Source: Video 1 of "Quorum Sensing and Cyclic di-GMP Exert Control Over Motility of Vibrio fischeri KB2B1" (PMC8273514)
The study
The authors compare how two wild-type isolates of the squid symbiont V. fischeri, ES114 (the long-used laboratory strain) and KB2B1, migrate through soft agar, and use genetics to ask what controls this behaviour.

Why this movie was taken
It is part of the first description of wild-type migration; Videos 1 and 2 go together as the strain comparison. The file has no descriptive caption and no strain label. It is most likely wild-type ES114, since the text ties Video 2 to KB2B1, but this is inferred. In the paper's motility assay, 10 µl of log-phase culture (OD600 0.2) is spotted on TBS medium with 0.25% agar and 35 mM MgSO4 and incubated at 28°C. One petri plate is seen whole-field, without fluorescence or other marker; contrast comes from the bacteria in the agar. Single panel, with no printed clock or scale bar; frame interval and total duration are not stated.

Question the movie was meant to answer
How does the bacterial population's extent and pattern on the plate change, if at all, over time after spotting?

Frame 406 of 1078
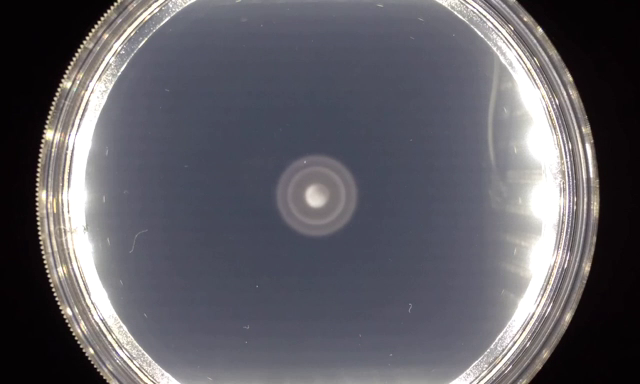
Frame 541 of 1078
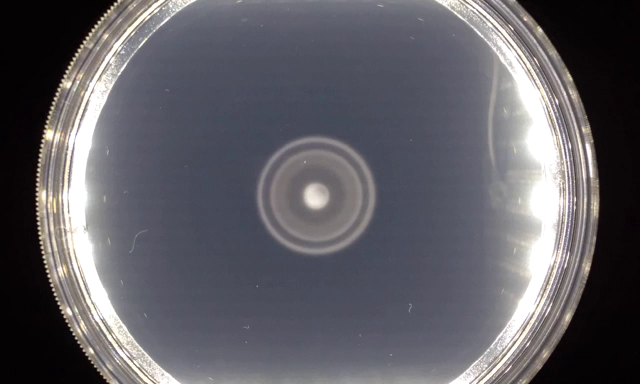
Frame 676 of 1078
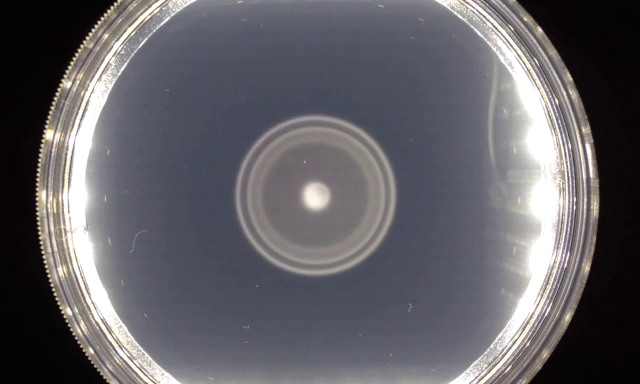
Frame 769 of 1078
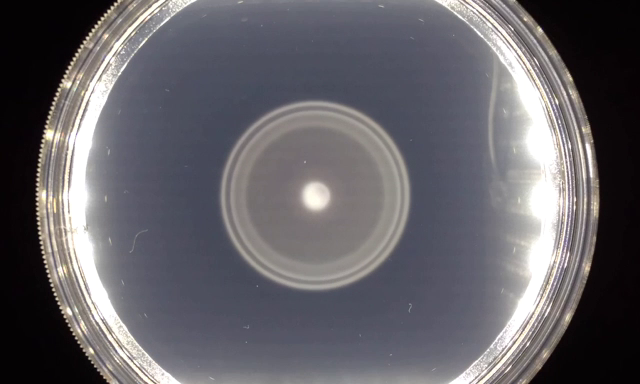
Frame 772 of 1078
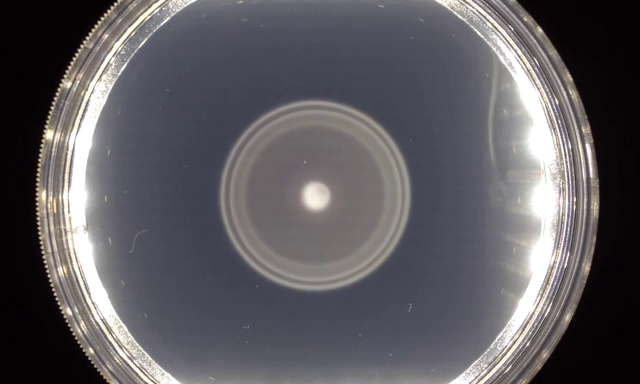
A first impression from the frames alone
Clearing begins beside the old core long after the inner band left, then its edge catches up and settles behind the bands. Seen: until about frame 462 the area inside the inner band is evenly turbid. A dim annulus then appears next to the core, clear by frames 493 to 524, and expands. By rough contact-sheet estimates, the first cleared radius had been crossed by the inner band nearly 200 frames earlier, whereas by about frame 616 the lag is closer to 90 frames. This weakens the notes' simple idea that cells change a fixed delay after the band passes, because the lag seems to shorten before it settles. Inference: clearing may need a local threshold, such as low oxygen, a depleted nutrient, or accumulated metabolite or autoinducer, first reached near the dense core. Alternatively, a late third group of swimmers may leave the core region and move outward faster at first. The diffuse early edge makes the lag approximate.

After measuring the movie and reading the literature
A third, steady edge trails two bacterial rings
On one plate, behind two expanding rings of swimming bacteria, a third edge where the haze thins by about 30% emerges beside the inoculation spot and moves outward at nearly constant speed; the wait behind the inner ring shrinks mainly because that ring was slow at first and later sped up.

On a soft-agar plate, swimming bacteria deplete what they follow and form rings. This movie, probably ES114, shows two sharp rings. The first reader noticed that the haze behind the inner ring later dims, starting beside the old spot, and that the wait between ring and dimming seems to shorten. All that follows rests on one plate; no second ES114 movie exists here to repeat it, and no oxygen, nutrient or cell-tracking data exist to name a cause.

The dimming is real. In a radial kymograph it is a separate edge, first trackable at frame 471, 19 px from the centre. It removes about 26-34% of the turbidity in every colour channel, while empty agar stays steady and the core only brightens. The area later refills. Exposure steps come much later.

The shortening wait is also real: about 158 frames at 20 px, 76 at 50 px, in all eight sectors, then creeping up to 93 at 115 px. A fixed delay after the ring passes is wrong here.

What changes is the picture of an edge that hurries and then settles. A straight line at 0.17 px per frame predicts its arrival to within about 2 frames; constant spacing does so to within 4-5, constant delay only to 23. The inner ring changes more: 0.086 px per frame early, 0.177 later. Small radii were crossed by a slow ring, so the wait there is long. In space the edge stays 12.6-14.9 px behind the ring, closing by 1.85 px in 8 of 8 sectors and then reopening. Constancy is not perfect: local speed is 0.103 in the first, halo-affected window, peaks at 0.185 and ends near 0.16, so mild slowing is possible.

Why an edge at all? A crest grows ahead of it, weak at first and a distinct peak from about frame 611. That leans towards a third travelling zone of cells over cells changing in place. But the early edge is nearly a plain step-down, the crest could be growth, and overall growth hides any mass balance. A local oxygen or nutrient threshold remains possible; quorum sensing is untested.

Video 2, matching KB2B1, shows neither rings nor edge. ES114 photographs in Figures 2A and 3D show the same late collar and dimmer centre. The paper, nearest of those opened, plots outer diameter and does not discuss the interior in passages read. Successive chemotactic bands are familiar; what is left is a quantified case from one plate, with key ring literature not accessible.

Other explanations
1. Fixed delay after band passage: rejected on this plate; lag 158 to 76 frames, constant-lag RMS 23.1. Under 0.01.
2. Local threshold (oxygen, nutrient, metabolite, autoinducer) first reached by the core, changing cells in place (motility, shape, settling): fits onset beside the core, steady propagation and the nearly crest-free early step. Against: the later travelling crest, which growth might also give. Not separable from rival 3 without chemical imaging. About 0.35.
3. Late third group of swimmers that moves outward 'faster at first': third zone favoured (0.55). 'Faster at first' has only mild support: edge speed declines from 0.169-0.185 (f511-571) to about 0.16 late, and it outruns the inner band by about 20% at f511-541 (0.169-0.185 against 0.143-0.152) chiefly because that band is still accelerating.
4. Quorum-sensing switch specifically: untested here. litR loss makes ES114 rings fuzzy (Fig. 6A), but interior edges are not examined. About 0.05 (a subset of rival 2).
5. Glare, contrast or exposure artefact: rejected; grey falls at fixed radius in all channels with agar steady. About 0.02. Core halo does limit the edge position inside about r=20.
6. Uneven frame interval: cannot explain it alone; with outer-front travel as clock, lag still falls from 18.4 to 11.7 px and later rises to 14.3.

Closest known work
Nearest opened: PMC8273514 (source, opened). Same strain, plates and rings; outer diameter and ring sharpness only. Left as new: position, speed and lag of the trailing edge on one plate.
PMC3948606 (opened by keyword): V. fischeri soft-agar motility genetics; no ring or clearing kinetics in the passages returned.
PMC7468203 (opened by keyword): V. fischeri chemoreceptors and LitR; zone sizes only.
PMC3867774 and PMC310034 (not available; the second id was a guess for DeLoney-Marino 2003). Serine/nucleoside attraction known only from a title in a reference list; ring-attractant assignment not tested.
PMC8536744, PMC5988668, PMC8903832 (abstracts only): bacterial bands following self-generated gradients; same general class, no V. fischeri third edge seen in the abstracts.
Successive chemotactic bands are established knowledge.

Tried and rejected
First kymograph used a wrong centre about 9 px off and free ellipse fits ran away; discarded and redone. First lag script failed, redone. Simple steepest-fall search over fixed frames picked band trailing edges at r=24-26 and from r=40; windows after band passage used instead. r=60 drop (41%) discarded for the exposure step. Mass balance uninformative: total rises about sixfold, f431-761. Constant-lag, constant-gap and constant-speed models compared.

